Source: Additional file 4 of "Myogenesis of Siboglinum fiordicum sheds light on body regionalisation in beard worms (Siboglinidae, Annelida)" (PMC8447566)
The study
The authors follow how muscles and body segments develop in larvae of the tube-dwelling marine annelid Siboglinum fiordicum, using confocal and electron microscopy of fixed larvae. They also film live larvae of successive stages to relate anatomy to movement.

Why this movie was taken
It records the behaviour of the oldest larval stage studied, the competent larva (up to about 0.9-1 mm long), with sediment. Larvae came from tubes of females collected in Norway and were raised in the laboratory for 1-2 weeks. They are live and untreated as far as stated; there is no fluorescent marker, and colours are those of ordinary light. Single view, filmed with a smartphone on a stereomicroscope. The printed label reads "competent larvae burying in the sediment". No scale bar, clock, frame interval or playback speed is given. Additional files 4 and 5 both concern this behaviour and the text does not cite them consistently, so which of the two descriptions fits this file is slightly unsure.

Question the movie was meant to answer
How do competent larvae move in sediment, and do their body shape, orientation and position change over time?

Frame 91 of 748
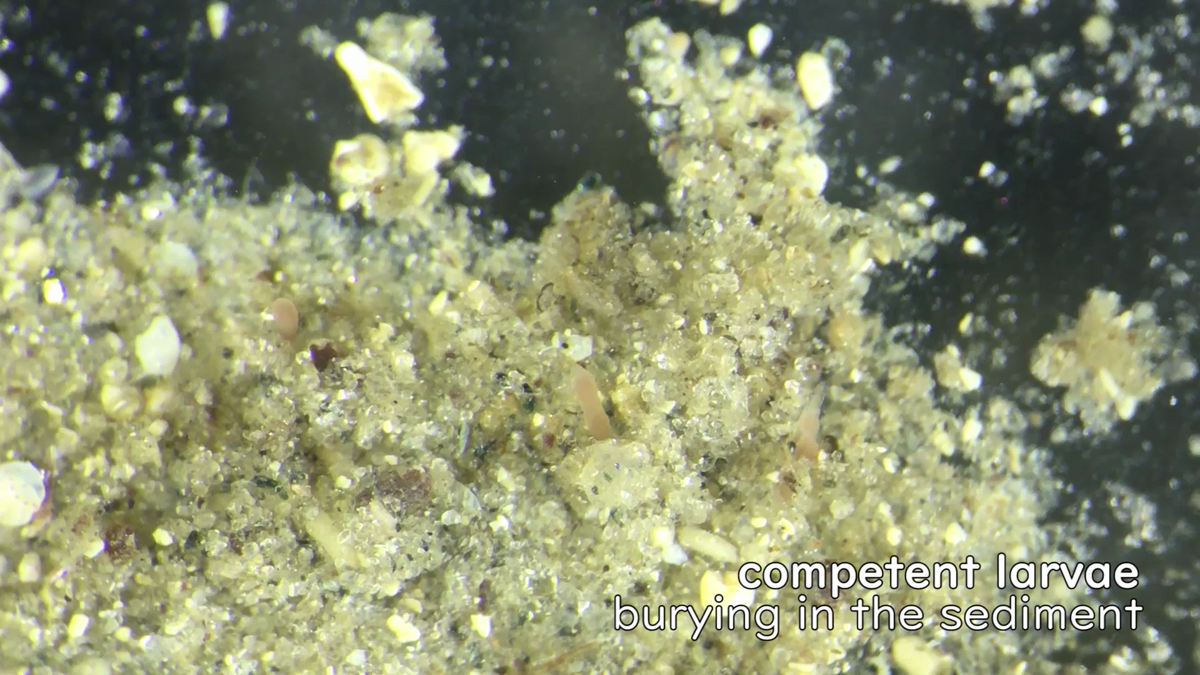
These are competent larvae of *Siboglinum fiordicum*, brooded in the mother's tube and now ready to settle. Each is a small, soft, worm-shaped animal. In this species the earliest larvae swim with cilia alone, then longitudinal muscle begins to bend the body; late metatrochophores have largely stopped swimming and lie on the bottom, and in them the bending posterior trunk has only longitudinal muscle, whose easily stretched cells let the body lengthen (companion films of the study, additional files 1-3). Competent larvae can also grip sediment with muscle-driven chaetae (additional file 6). Burrowing needs such parts to work together, one region anchoring while another moves. The movie asks whether the larvae do this among real grains, changing shape, orientation and position.

At this moment at least three larvae appear to be already among the grains. The central one is extended and slightly bent, its lower end disappearing beside a clump of sediment. The one to its right is also partly hidden, with a translucent, tapering upper end and a more opaque, pinkish body below, probably because the gut is packed with yolk there (PMC9613708). To the left, only a short, rounded part of a third shows, so it is either contracted, end-on or mostly buried. Head and tail cannot be read from this frame. In another film of this stage the larva burrows head down and leaves a tapering, translucent posterior end exposed (additional file 5), so these free ends are probably posterior too. A single frame cannot show whether any larva is advancing.

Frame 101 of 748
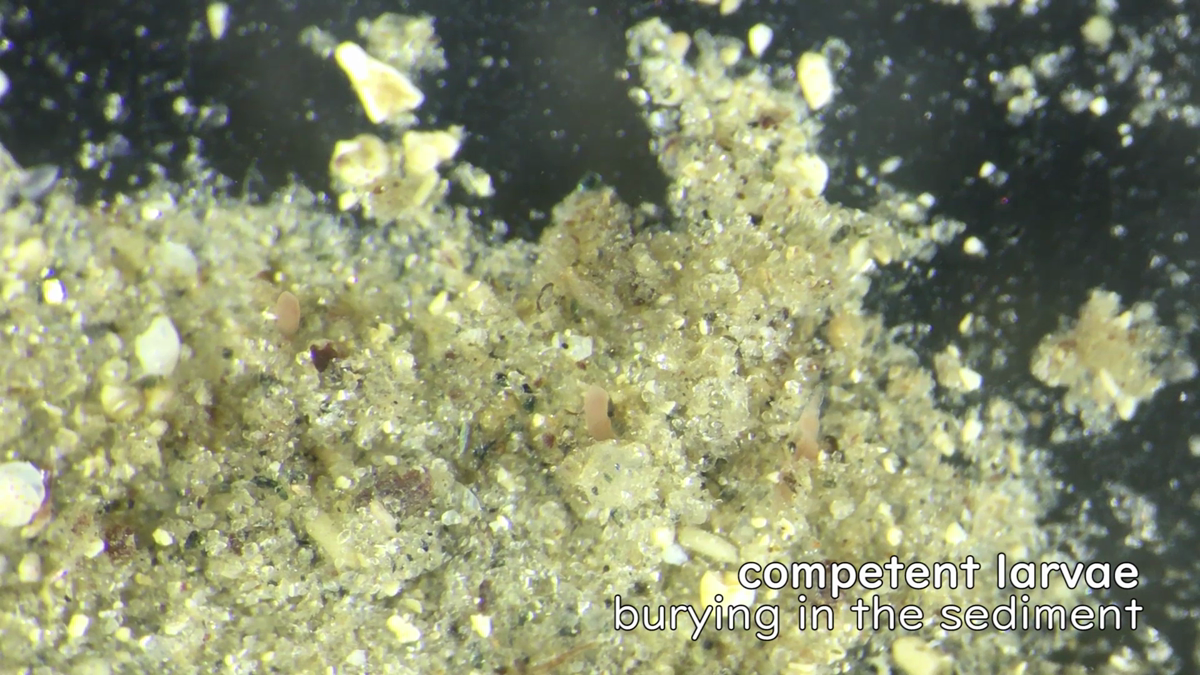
The central larva is shortening its exposed body: its free end draws back toward the sediment clump while the body beside the clump stays in place, and the visible part becomes stubbier, slightly thicker and more upright. The retraction starts slowly and is clearest at the end of the interval. Longitudinal body-wall muscle is probably contracting; because the fluid and tissue inside keep nearly constant volume, a shortening body must widen. The hidden end may be held among the grains, perhaps by chaetae, so that contraction pulls the free end toward it. Some of the loss of length could instead be body sliding under the clump or tilting toward the viewer, and the neighbouring grains do not visibly shift, so this is not yet evidence of burrowing progress.

The left larva exposes slightly more of its rounded body, a small extension or tilt, while the right one hardly changes. The larvae are therefore moving independently, not being carried by a shared current.

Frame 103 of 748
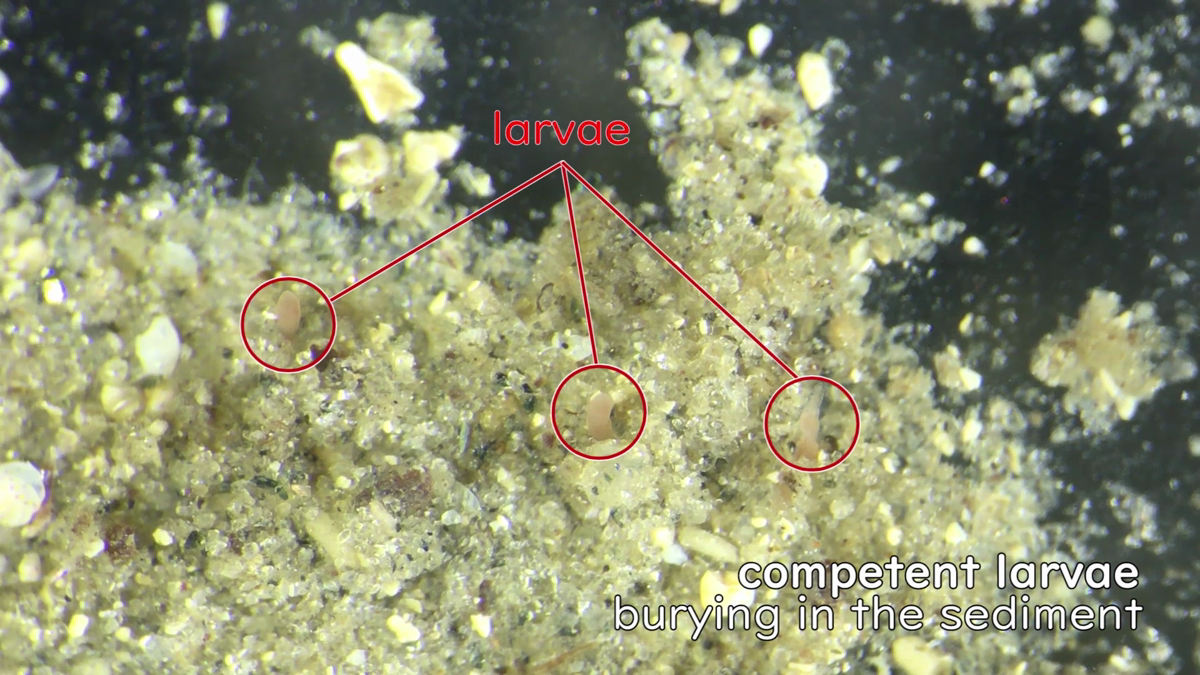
The central larva carries its retraction further: over just two frames its free end draws a little closer to the sediment clump and swings toward the right-hand larva, while the body where it meets the clump stays in place. The exposed part is now shorter and slightly thicker, with a shallow hollow along the side it leans toward. Straight shortening needs longitudinal muscle to contract all round the body, so this added bend probably means the fibres on the hollow side are pulling harder. The fixed base again fits a hidden end held among the grains, although a tilt toward the viewer would also shorten the visible body.

The left and right larvae barely change, so this is one animal's own movement. The authors' markings confirm that these three bodies are the larvae. The surrounding grains stay put, so the central larva has changed posture without any visible burrowing progress.

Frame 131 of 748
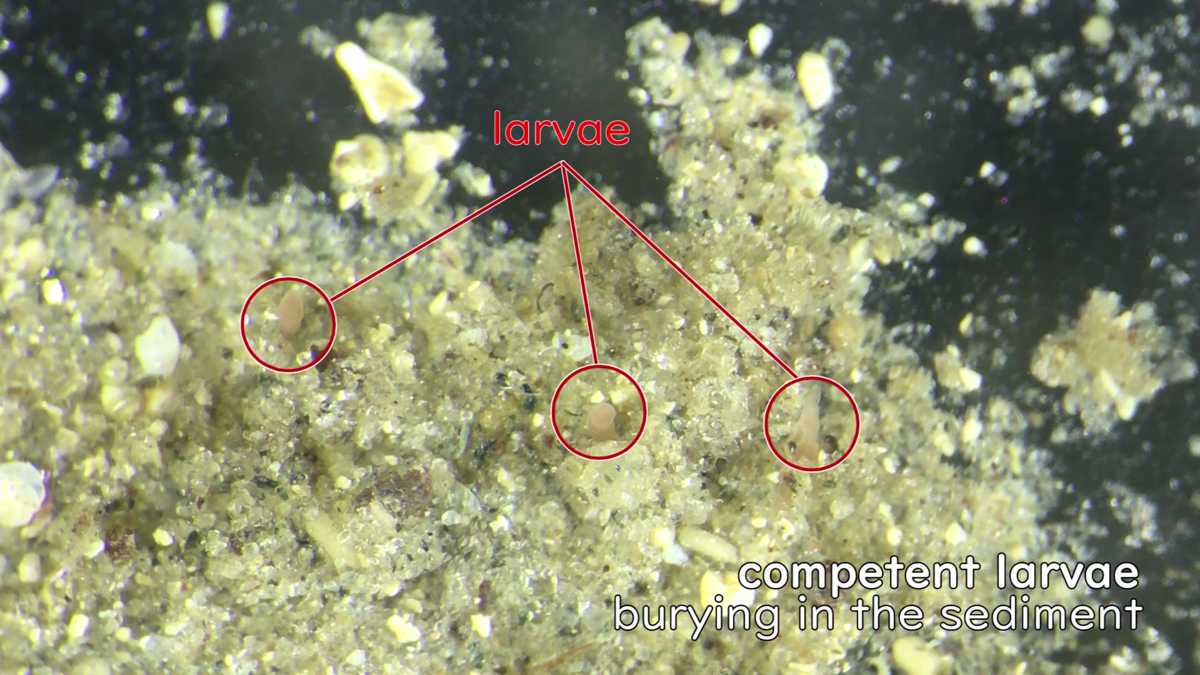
The central larva goes from bending sideways to pointing its free end toward us. It first leans further toward the right-hand larva, deepening the hollow on that side, then the lean disappears as the tip swings up and becomes a pale disc overlapping a short column of trunk, a pose that barely changes at the end. One-sided longitudinal contraction probably continues while the pulling side moves round the body, so the bend turns out of the plane of view. Foreshortening then accounts for part of the apparent loss of length; some even contraction could add to it, since the column is slightly wider than before.

Grains beyond the tip become clearer as the body clears them. The base stays beside the same clump and the larva shows no definite burrowing progress. The left larva tilts slightly and the right one's translucent end straightens a little from its outward lean, both small changes; neither copies the central larva's movement.

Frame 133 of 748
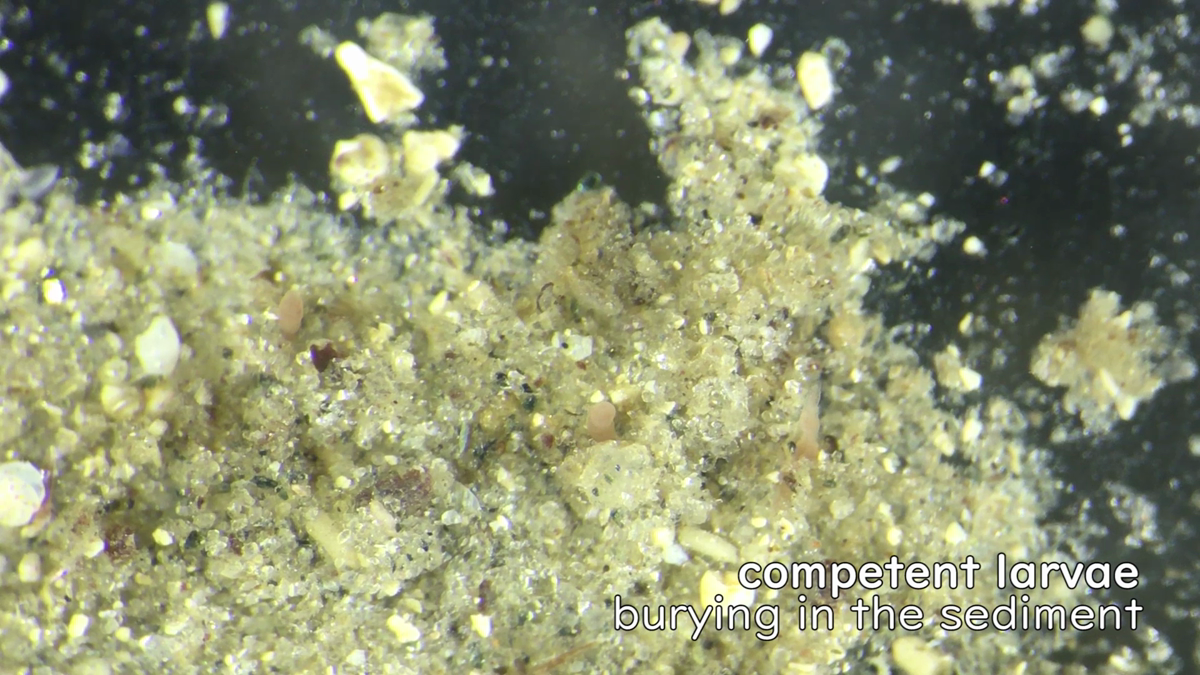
The larvae hardly move over these two frames; most of the visible change is the removal of the authors' markings. The central larva holds its bent posture, with its base still beside the same sediment clump and the neighbouring grains in place. Its rounded free end still overlaps a short column of trunk and points partly toward the viewer, with a notch below it on the side facing the right-hand larva, so one-sided longitudinal contraction probably persists.

The left larva remains a short oval and the right one a slender column with a translucent free end, so neither shows a clear extension or retraction. None of the three sinks measurably into the sediment here, which suggests a brief pause in posture rather than a burrowing stroke.

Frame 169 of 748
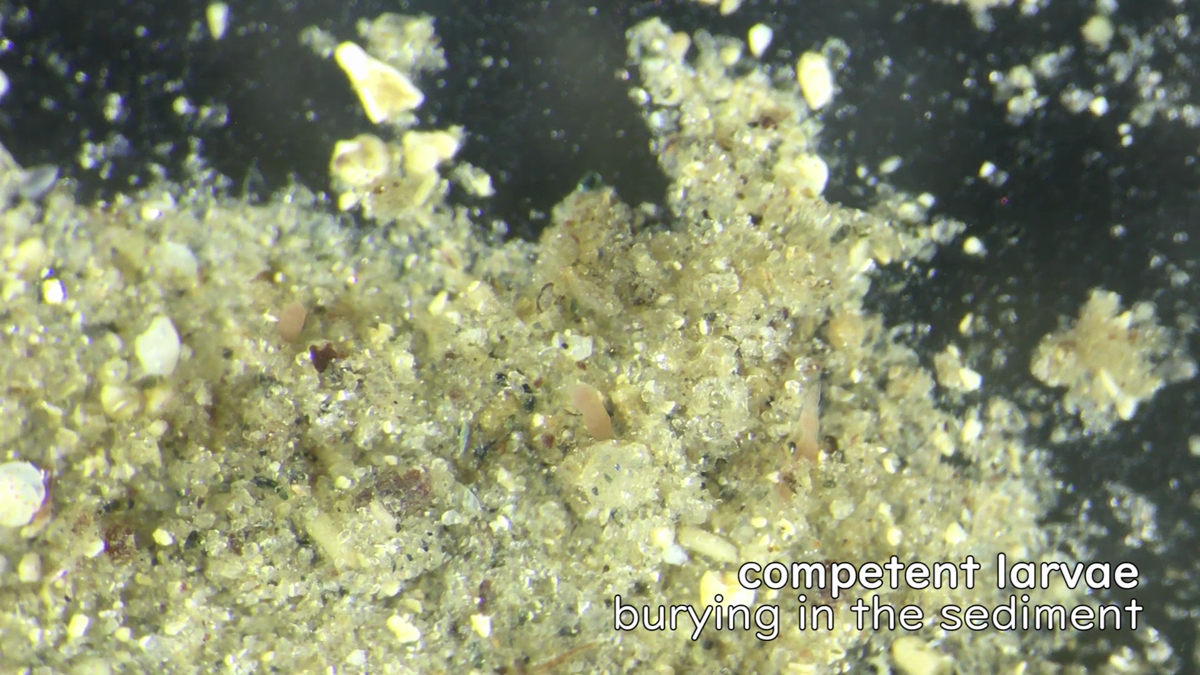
The central larva reverses its retraction and stretches out again. It stays hunched at first, with its tip turning back toward the right-hand larva, then straightens and lengthens, and by the end its free end leans away from that neighbour, opposite to its earlier bend. Longitudinal fibres on the formerly hollow side are probably relaxing while those on the other side pull. The trunk narrows only slightly, so much of the gain is probably a tip swinging back down from the viewer. Its base stays beside the same clump, so the earlier loss of visible length was mostly a reversible change of posture, not lasting withdrawal into the sediment.

The extended tip carries a pale, translucent cap beyond the pinkish trunk, like the right larva's free end, so the two are probably exposing the same, posterior body region. The left larva tilts and shows slightly less of its body, whereas the right one holds still. Nearby grains are not clearly displaced: the central larva is sweeping its free end from a held base without visibly burrowing deeper.

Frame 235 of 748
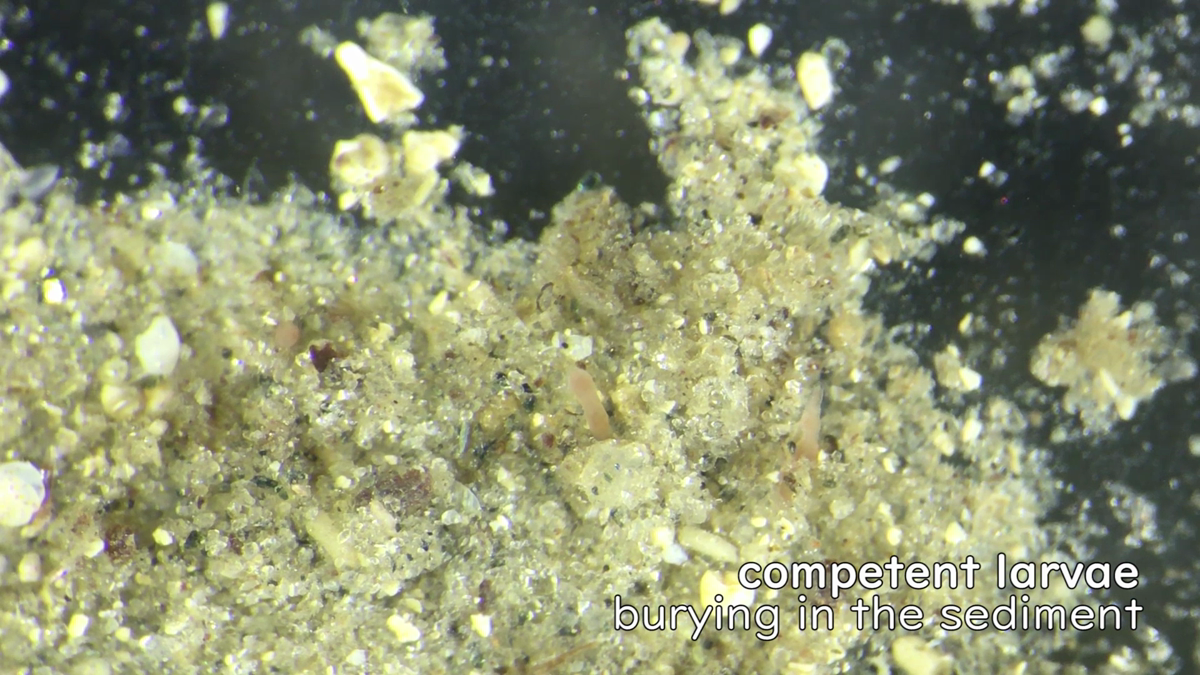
The left larva draws in while the central one stretches further, again showing that each animal drives its own movement. The left larva tilts toward the central animal in the first half, swings back upright, then quite abruptly near the end becomes a smaller, rounder knob set lower among the grains. A quick longitudinal contraction toward a buried, gripping end would do this. It could be a first step of burial, but a tip turned toward the viewer would look similar, and the central larva's earlier shortening proved reversible.

The central larva lengthens slowly, mostly early on, keeping its lean and its base beside the same clump. It becomes only slightly more slender, so relaxing longitudinal muscle or a tip still swinging flat could each contribute. Its tip keeps a thin translucent cap over the pink trunk. In mid-interval the right larva flicks its pale tip toward the central animal until it lies beside a bright grain, then soon swings it back; only the last part of the body bends, so local longitudinal fibres probably pull on that side. The bright grain does not move. Grains touching the left larva just begin to shift as it draws in.

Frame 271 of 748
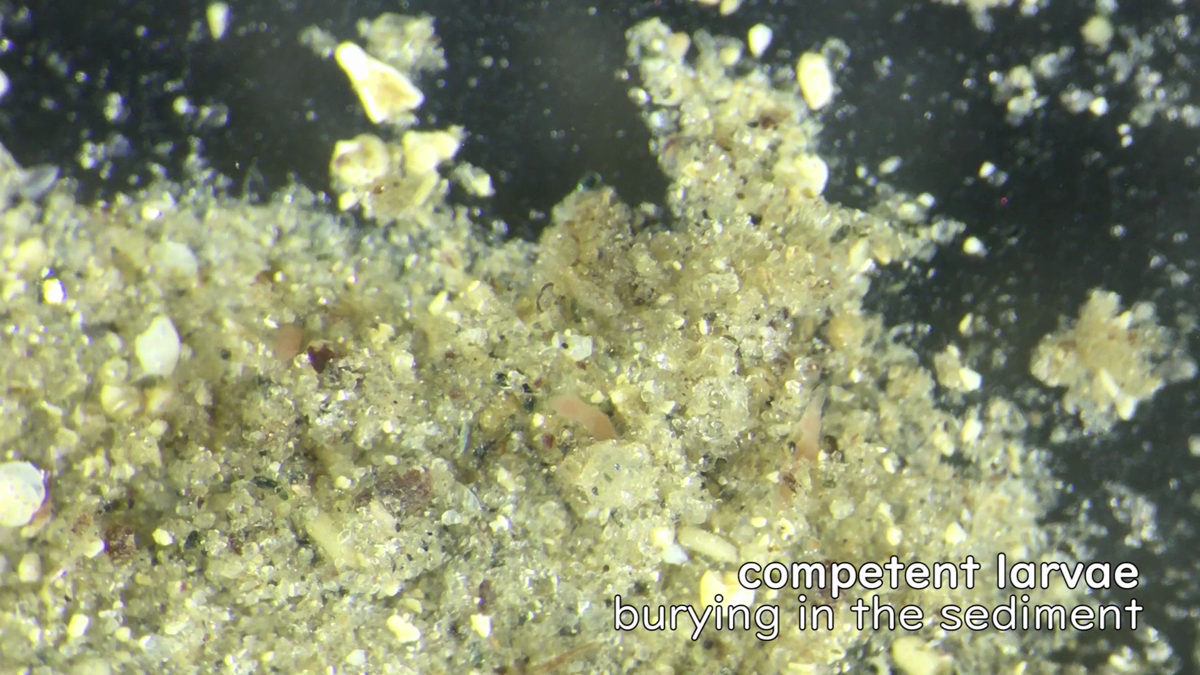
The central larva bends sharply over to the side. It holds its extended lean for most of the interval, shortens a little, then late and quickly swings its free end toward the left larva until the exposed body slants low over the grains. Its base stays beside the same clump, so longitudinal muscle on the hollow side, away from the right-hand larva, is probably contracting hard against a held hidden end while the opposite fibres lengthen. The paler tip becomes less distinct against the grains. If the hidden end is the head, as in the companion film, this is a swing of the posterior body, not a head searching for an entrance.

The left larva soon turns from a small knob into a broader, lower oval, and the grains on both sides of it shift together, away from the open-water edge and the central larva, by about a tenth of its width or a little more, while grains further off stay still. Its hidden body is therefore pushing or dragging sediment as its posture changes. The broader outline weakens my suggestion that its withdrawal was a first step of burial, since more body shows again. The right larva barely changes.

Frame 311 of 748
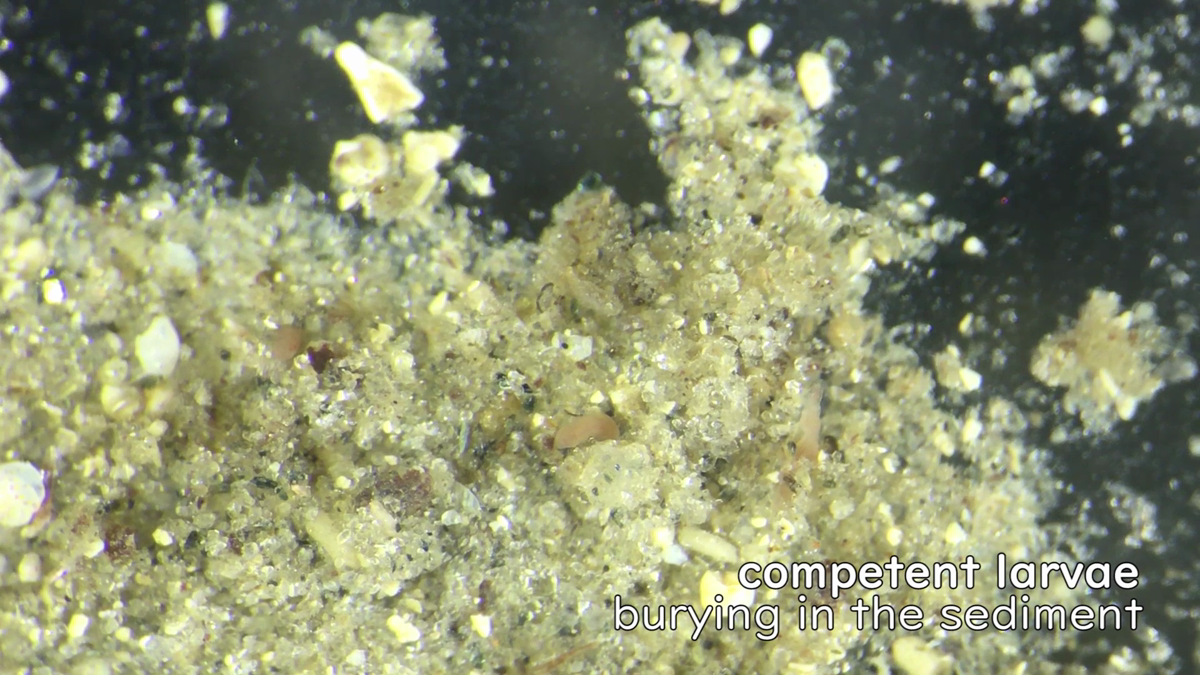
The central larva completes its sideways bend, then draws itself together. Early and fairly quickly, its free end swings further down until the exposed body lies almost flat along the edge of the clump that hides its base. The free end then pulls back slowly toward the base, and the slender arch becomes a plump bean. Because it visibly thickens as it shortens, longitudinal contraction at nearly constant volume is now a better explanation than foreshortening alone, although some tilt may add to the effect.

The pale tip, distinct at first, disappears as the narrowed free end turns down toward the grains. It may be tucked in, drawn back or bent under the trunk; entry into the sediment is not shown. The clump at the base gives way very slightly, by only a few hundredths of the trunk's width, as the body comes down beside it, a hint that the larva presses on it. The left and right larvae scarcely change, and the grains around the left one keep their displaced position. The central animal remains in the same spot, but its body now lies lower and more compact against the sediment, a posture it could still reverse.

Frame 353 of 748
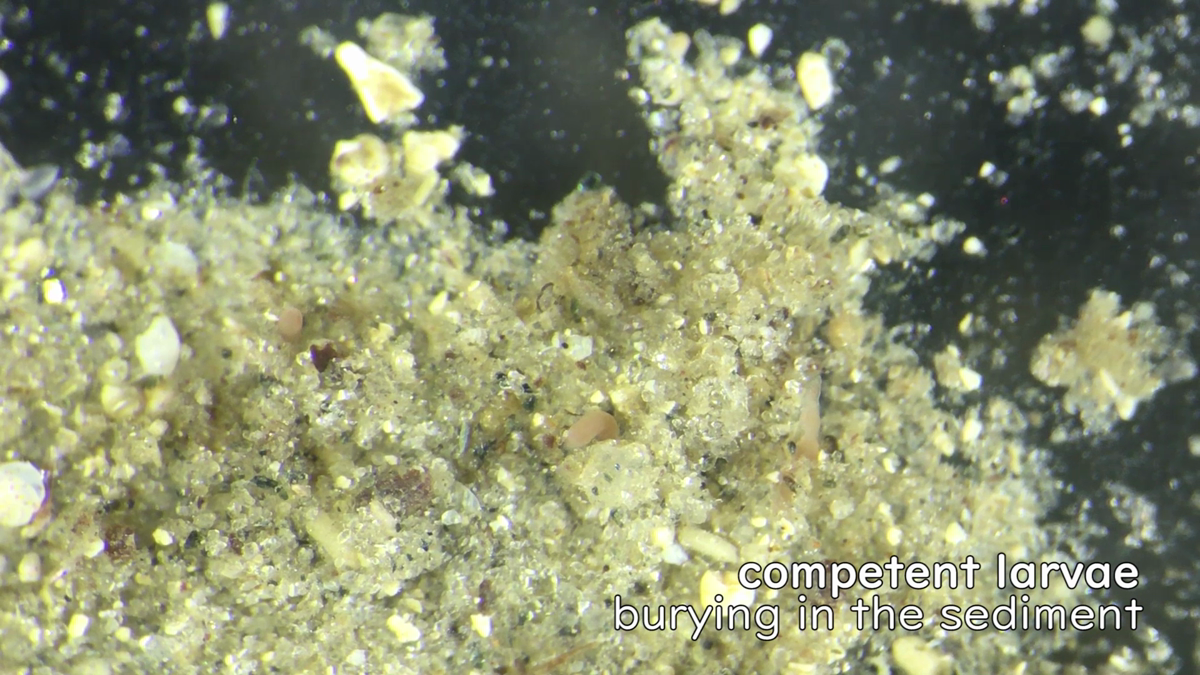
The left larva now becomes the active one and moves sediment as it does so. Its exposed body holds a broad, low oval at first, then from mid-interval narrows into a smaller, sharper, nearly round knob that shifts toward the sediment's open-water edge, and at the very end lengthens again into a short oval. Withdrawal alone should not carry the outline outward like this, so the larva is probably swinging its free end up by one-sided longitudinal contraction, passing through a pose seen nearly end-on. As it swings, the dark grain beside it and the grains at its base slide back to about where they lay before its earlier withdrawal, roughly a tenth of its width or more. The reversible shift shows that the hidden body is mechanically coupled to the grains around it.

The central larva continues its slow gathering: its free end draws back slightly, and the flat bean becomes shorter and more tilted beside the same clump. That weakens the idea that its tip was entering the grains. The right larva exposes slightly more translucent tip. Sediment has thus been moved and released, but neither active animal shows net burial.

